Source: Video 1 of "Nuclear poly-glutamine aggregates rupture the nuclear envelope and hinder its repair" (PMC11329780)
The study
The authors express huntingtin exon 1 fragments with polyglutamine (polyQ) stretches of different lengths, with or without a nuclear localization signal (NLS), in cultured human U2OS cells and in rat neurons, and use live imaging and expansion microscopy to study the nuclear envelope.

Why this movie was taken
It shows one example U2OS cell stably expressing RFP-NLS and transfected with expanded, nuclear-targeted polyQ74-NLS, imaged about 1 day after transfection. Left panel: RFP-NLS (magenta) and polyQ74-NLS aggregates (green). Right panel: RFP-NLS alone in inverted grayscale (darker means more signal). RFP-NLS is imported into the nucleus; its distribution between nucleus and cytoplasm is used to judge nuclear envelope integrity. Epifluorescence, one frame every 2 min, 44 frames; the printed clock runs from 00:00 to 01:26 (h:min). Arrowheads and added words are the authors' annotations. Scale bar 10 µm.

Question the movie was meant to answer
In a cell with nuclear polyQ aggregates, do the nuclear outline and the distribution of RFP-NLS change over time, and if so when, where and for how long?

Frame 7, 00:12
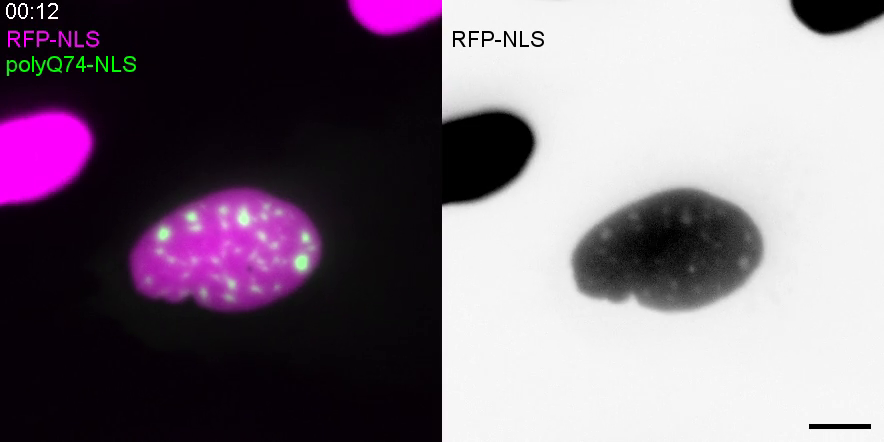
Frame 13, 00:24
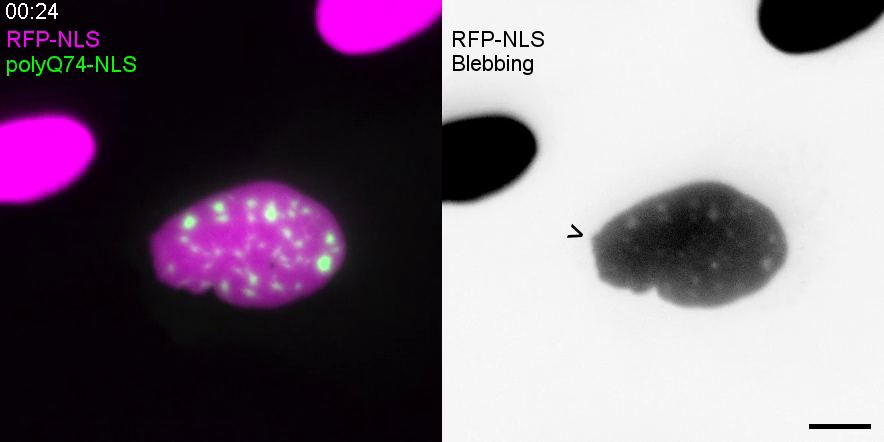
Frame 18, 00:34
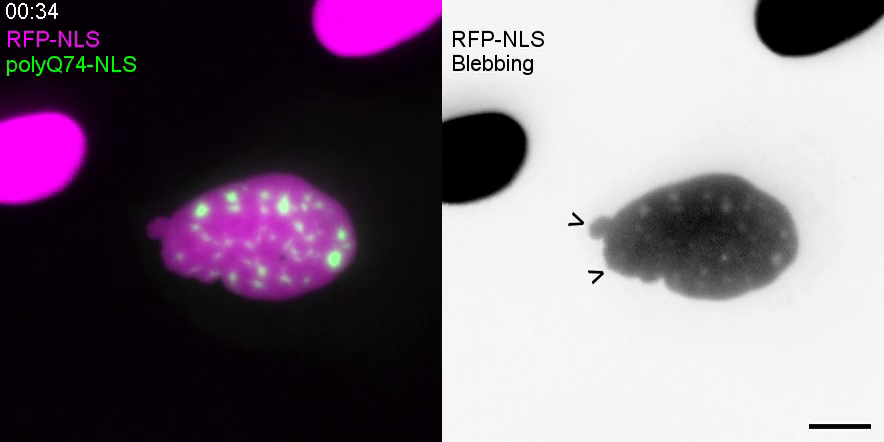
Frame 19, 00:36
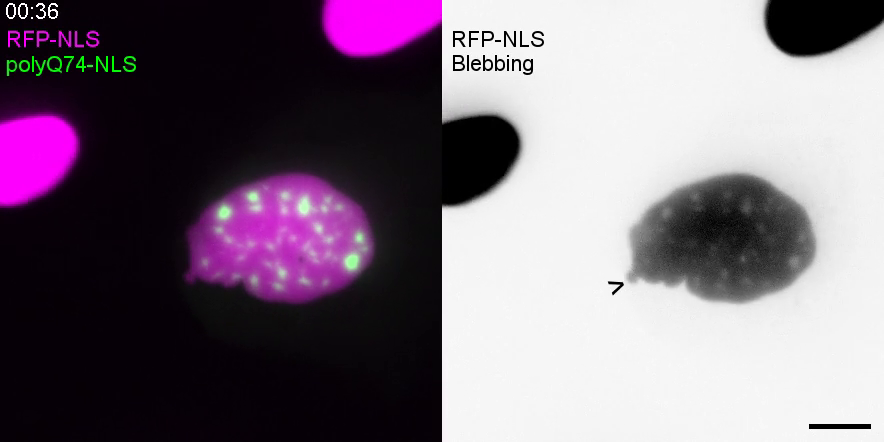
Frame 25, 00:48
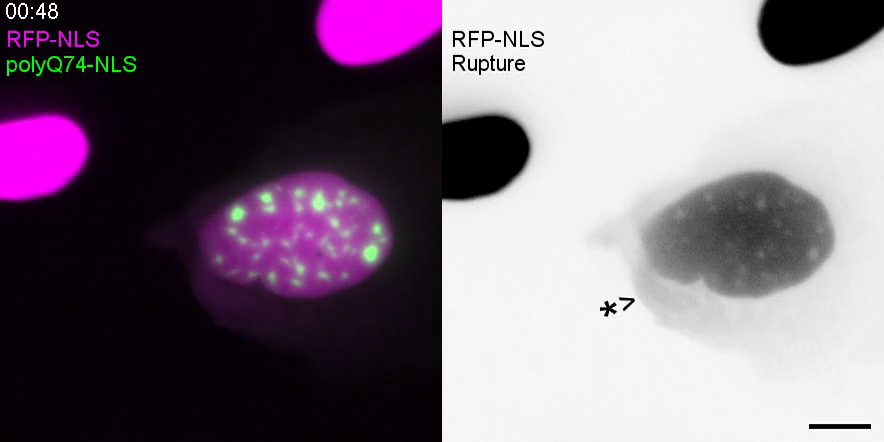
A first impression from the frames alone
Both bleb tips stay almost fixed in the field while the nucleus moves away, so blebs lengthen by about the distance the nucleus advances. Seen: from 00:24 to 00:34 the first bleb's tip holds nearly the same position while the nuclear front advances by roughly 1.5-2 µm. From 00:36 to 00:46 the second bleb's tip also lags while the front advances. The notes mention this only for the first bleb. Inference: the tips may be anchored (LINC-cytoskeleton, a retraction fibre, or dragged ER/outer membrane), so that forward nuclear movement draws out the herniation. The round, necked shape still suggests that pressure fills it. A mixed mechanism, with a tether setting length and pressure setting width, would differ from purely pressure-driven blebbing. Small whole-field shifts limit the precision.

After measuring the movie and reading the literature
First bleb tip lags; second does not
In one cell, one of its two nuclear blebs kept its tip level along the direction of travel while the nucleus moved away, then vanished when the cell's stuck rear snapped forward; the second bleb did not lag, and no anchor or pulling force was tested.

What came out against the claim comes first. One of two blebs fits. The decisive tests of an anchor (actin, ER or nesprin labels, LINC disruption, cutting the cell rear) cannot be run on these data. The test that could be run, whether bleb 1 lengthens step by step with nuclear advance, gave r=0.18-0.50 and was not significant on 5-7 steps.

What is seen: with the nucleus registered on its aggregates, the first bleb's tip stays at 24.0-24.3 µm along the travel axis from 00:24 to 00:34, while its base advances 1.83 µm and the bleb lengthens 2.09 µm. Thresholds agree. But the tip also slides 2 µm sideways with its base, unlike a point held in place.

The second bleb does not lag: its left edge moves 1.47 µm and the plain nuclear rear beside it 1.34 µm, and its fastest growth is outward motion of its lower tip. That is the refutation the first reader named.

In movie 2, about 0.8 µm of lengthening was outward tip motion and 1.1 µm was the nucleus backing away. Movies 3 and 4 could not test it.

One event gives context. While bleb 1 grew, the cell's own rear edge was nearly stationary; between 00:34 and 00:36 it jumped 5-6 µm forward, the nucleus jumped 3.2 µm, the left neighbour recoiled, and bleb 1 vanished without an RFP leak. I first read this as release of a stretched nucleus. The measurements do not support that: aggregate strain along the long axis was at most 0.5% before release, and about 3% shortening came after it. The retracting rear probably compressed the nucleus and pushed the bleb back, though the order within 2 min is unseen. Advance alone is also insufficient: the rear pole moved 3.5 µm in the 8 min before any bleb.

The simplest account is therefore an ordinary herniation growing at an average rate that matched nuclear travel; tension from the rear or a tip tether is possible but weakly supported. The source paper reports blebbing, myosin dependence and compressive force; the figures of live blebs do not plot tips, and Fig. 1C omits bleb 1. The nearest opened work deals with imposed pulling, and another shows MEF blebs outlast actin loss. What remains new is a description of one bleb in one cell.

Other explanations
1. Axial tension between a stuck cell rear and a forward-pulled nucleus draws out bleb 1, without a tip anchor (about 20%). For: cell rear nearly stationary while the bleb grows; bleb lost in the release step. Against: aggregate strain along the axis only 0-0.5% before release; bleb 2 grew after release.
2. Tether at the bleb tip by LINC, retraction fibre or ER (about 12%). For: level tip of bleb 1. Against: 2 µm lateral slide, no visible filament, round neck, bleb 2. Needs actin, nesprin or ER labels and KASH or severing tests, none available.
3. Bleb filling space up to the stationary rear cortex (about 5%). For: rear edge and tip both nearly stationary. Against: a gap of roughly 2.5-3.5 µm remains.
4. Stage drift or threshold artefact (under 5% for bleb 1). Against: neighbours move differently, lengthening is seen in the body frame, four thresholds agree. A few tenths of a µm of common drift cannot be excluded: there is no static landmark.

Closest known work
Nearest opened: PMC8928808 (passages): U2OS and A549 nuclei pulled into pipettes at controlled rates dilute lamin and rupture at high curvature; also discusses pressure-relieving blebs. Same: pulling and pressure as drivers. Different: imposed deformation, no free rear bleb tracked. What is left as new is only a single-bleb description of a level tip and loss at rear release.
PMC11329780 (source, passages and figures opened): same cell, blebbing reported; no tip or rear-edge analysis found.
PMC7529418 (review, passages): LINC disruption lowers ruptures, KASH2 removes blebs in progerin muscle cells; no tip kinematics.
PMC13761373 (passages): MEF blebs remain after actin depolymerisation or isolation, secondary blebs often short-lived; argues against blebs being held out by tension. Here the first, not second, bleb was lost quickly.
PMC8657813 and PMC11883274: only abstract openings seen.
PMC4833568 (Denais 2016): not in the open collection, not read.

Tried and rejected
My first reading, that the nucleus was stretched before release and relaxed after it, failed: the raw long-axis rise was mostly the bleb, and aggregate strain was flat before release. Step-wise correlation of length with advance was not significant, on few steps. Pure stage shift rejected with two neighbours. Threshold effect rejected for bleb 1. Opening-based bleb segmentation missed bleb 1 in some frames, so contour tips were used. Bleb 2's body-frame x growth (1.0 µm) was not counted as tip lag because the rear face beside it was re-expanding. Cannot be run here: anchor labels, LINC disruption, faster imaging, stationary-nucleus controls.

